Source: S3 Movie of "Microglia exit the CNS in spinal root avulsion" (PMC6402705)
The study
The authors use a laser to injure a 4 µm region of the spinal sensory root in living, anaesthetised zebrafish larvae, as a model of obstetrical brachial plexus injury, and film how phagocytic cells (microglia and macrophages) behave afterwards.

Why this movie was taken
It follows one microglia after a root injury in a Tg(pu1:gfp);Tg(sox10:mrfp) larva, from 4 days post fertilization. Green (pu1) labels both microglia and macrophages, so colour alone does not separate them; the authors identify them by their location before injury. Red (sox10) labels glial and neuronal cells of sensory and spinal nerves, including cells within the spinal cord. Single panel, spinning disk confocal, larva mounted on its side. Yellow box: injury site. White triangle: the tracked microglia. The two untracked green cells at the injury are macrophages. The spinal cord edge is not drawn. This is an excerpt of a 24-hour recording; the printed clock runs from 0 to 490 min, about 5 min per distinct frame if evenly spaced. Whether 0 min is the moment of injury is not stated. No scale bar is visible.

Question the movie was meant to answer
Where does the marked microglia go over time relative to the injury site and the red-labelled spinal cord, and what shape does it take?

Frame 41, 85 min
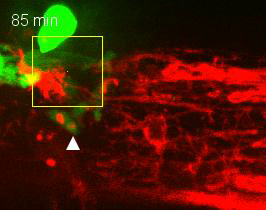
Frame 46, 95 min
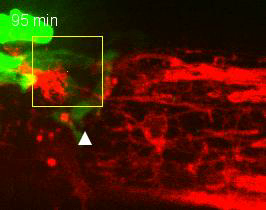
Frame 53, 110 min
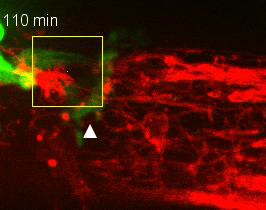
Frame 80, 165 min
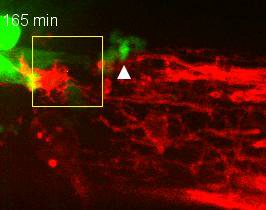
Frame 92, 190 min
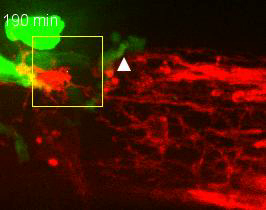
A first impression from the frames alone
Pu1-positive cells reuse one narrow corridor at least four times. Frames: a thin pu1-positive process runs along nearly the same curve at about 65-110 min before the outward move, at 185-205 min as a reach back, at 345-395 min as an isolated arc, and at 470-490 min after the return. Two of these uses accompany whole-body transits. Inference: repeated choice of one line suggests a physical guide, such as the glial or basement-membrane boundary, the root's entry channel, or a remnant laid down by the first pass, more than free chemotaxis to the injury. If so, the route itself may mark the unseen cord boundary or portal. Drift and ownership of the arc are uncertain.

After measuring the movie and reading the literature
Phagocyte arms line one edge beside injured root
In one injured zebrafish larva, immune-cell arms appeared three separate times in eight hours along almost the same curved tissue edge, but the filmed cell's body did not come back that way, so this looks more like cells hugging a boundary than using a fixed corridor.

What could not be tested comes first: the movie is one projection, without depth, a glial-boundary label or a boundary ablation, and three events are too few for a fair chance model. Whether the line is a guide is therefore open.

After the root injury a dark gap lies between red debris and the sox10-labelled cord. The first reader saw pu1 cells use one curve on the cord side of this gap at least four times, twice with the whole cell body.

The arms are real. A thin green process lies on the curve in every named window. Its median position agrees within 1.2 px between the first two windows, 1.7 px between the last two, and 4.5-6.1 px between early and late; single rows differ by up to 12.8 px. The cord edge moved in the same direction by about 5-6 px, an approximate figure because the red fades and one patch failed.

The count falls to three of four. The first two windows are one stay by the marked cell. The edge then drops to background at 255-270 min, fills again from about 335 min, empties at 400-410 min, and its upper part is empty at 450-465 min before the last use. Only one of two body transits follows the line: the marked cell returned about 30 px deeper in the red tissue, then put an arm up the edge. The edge is not compulsory.

Ownership of the middle arc is uncertain. It joins an unmarked dim cell at lower left for a few frames, which suggests sharing between two cells. But a green fragment was already on the upper edge before that join, so it may belong to either cell.

I favour arms hugging the place where cord tissue ends (inference, about 55%). Feeding on debris along that edge and chance overlay are serious rivals at about 20% each. Lane counts favour the edge over the gap at 100-230 min but not at 90 or 250-260 min. A visible trail from the first pass is not supported.

None of four other movies shows separate reuse. S10 has one seated cell with a process on one line in 60 of 60 late frames, which the paper shows as repeated reaching.

The paper already reports boundary squeezing, 6.25 crossings on average and repeated reaching. The figures opened (Figs 1, 2, 4, S16, S17) do not compare routes; S7 and S9 were unavailable. Routes set by tissue architecture are known for neutrophils. What is new is small: a shared edge in one fish.

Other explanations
(1) Debris feeding, about 20%. For: red puncta and debris lie on the edge and by the arms. Against: arms are long and continuous instead of stopping at one punctum. Not tested by any count. (2) Chance in limited space, or overlay at different depths in one projection, about 20%. For: three events, one fish. Lane counts favour the edge over the gap at 100-230 min (0.24-0.61 against 0.03-0.31), but at 90 min (0.41 against 0.44) and 250-260 min (0.27, 0.15 against 0.31, 0.39) they do not; the gap holds static haze and lanes were chosen after viewing. (3) Remnant or trail of the first pass, about 5%. Against: edge at background at 255-270 and 400-410 min. An unlabelled trail is not excluded. (4) Drift, box line or display artefact as the cause of the arms: excluded, since they change from frame to frame and lie off the box line; these limit precision to several px.

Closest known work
Nearest: PMC6402705 (opened, the source): same movie, repeated crossings and reaching. What is left as new is only that separate arms lie on the same edge in this one fish. PMC12889812 (opened in passages; preprint): larval zebrafish neutrophils take paths set by epithelial architecture, and followers in vitro meet less confinement; other cell and tissue. PMC10562931 (opened in passages; review): restates microglial exit at the dorsal root entry zone. Abstract only: PMC12140350, PMC12307229, PMC6996490, PMC6362287.

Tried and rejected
Ridge detection locked on the box line and an inpainted version was still biased, giving gaps up to 12 px; replaced by interpolation and weighted centroid. Patch p2 flipped sign in chained registration. My first claim that window C is plainly a second cell's arm was withdrawn after checks. My first claim that S10 repeats the finding was withdrawn: it is one persistent process. No fair chance model was possible with three events. Searches found no report of microglia reusing a route; they cover titles and abstracts of open papers only.

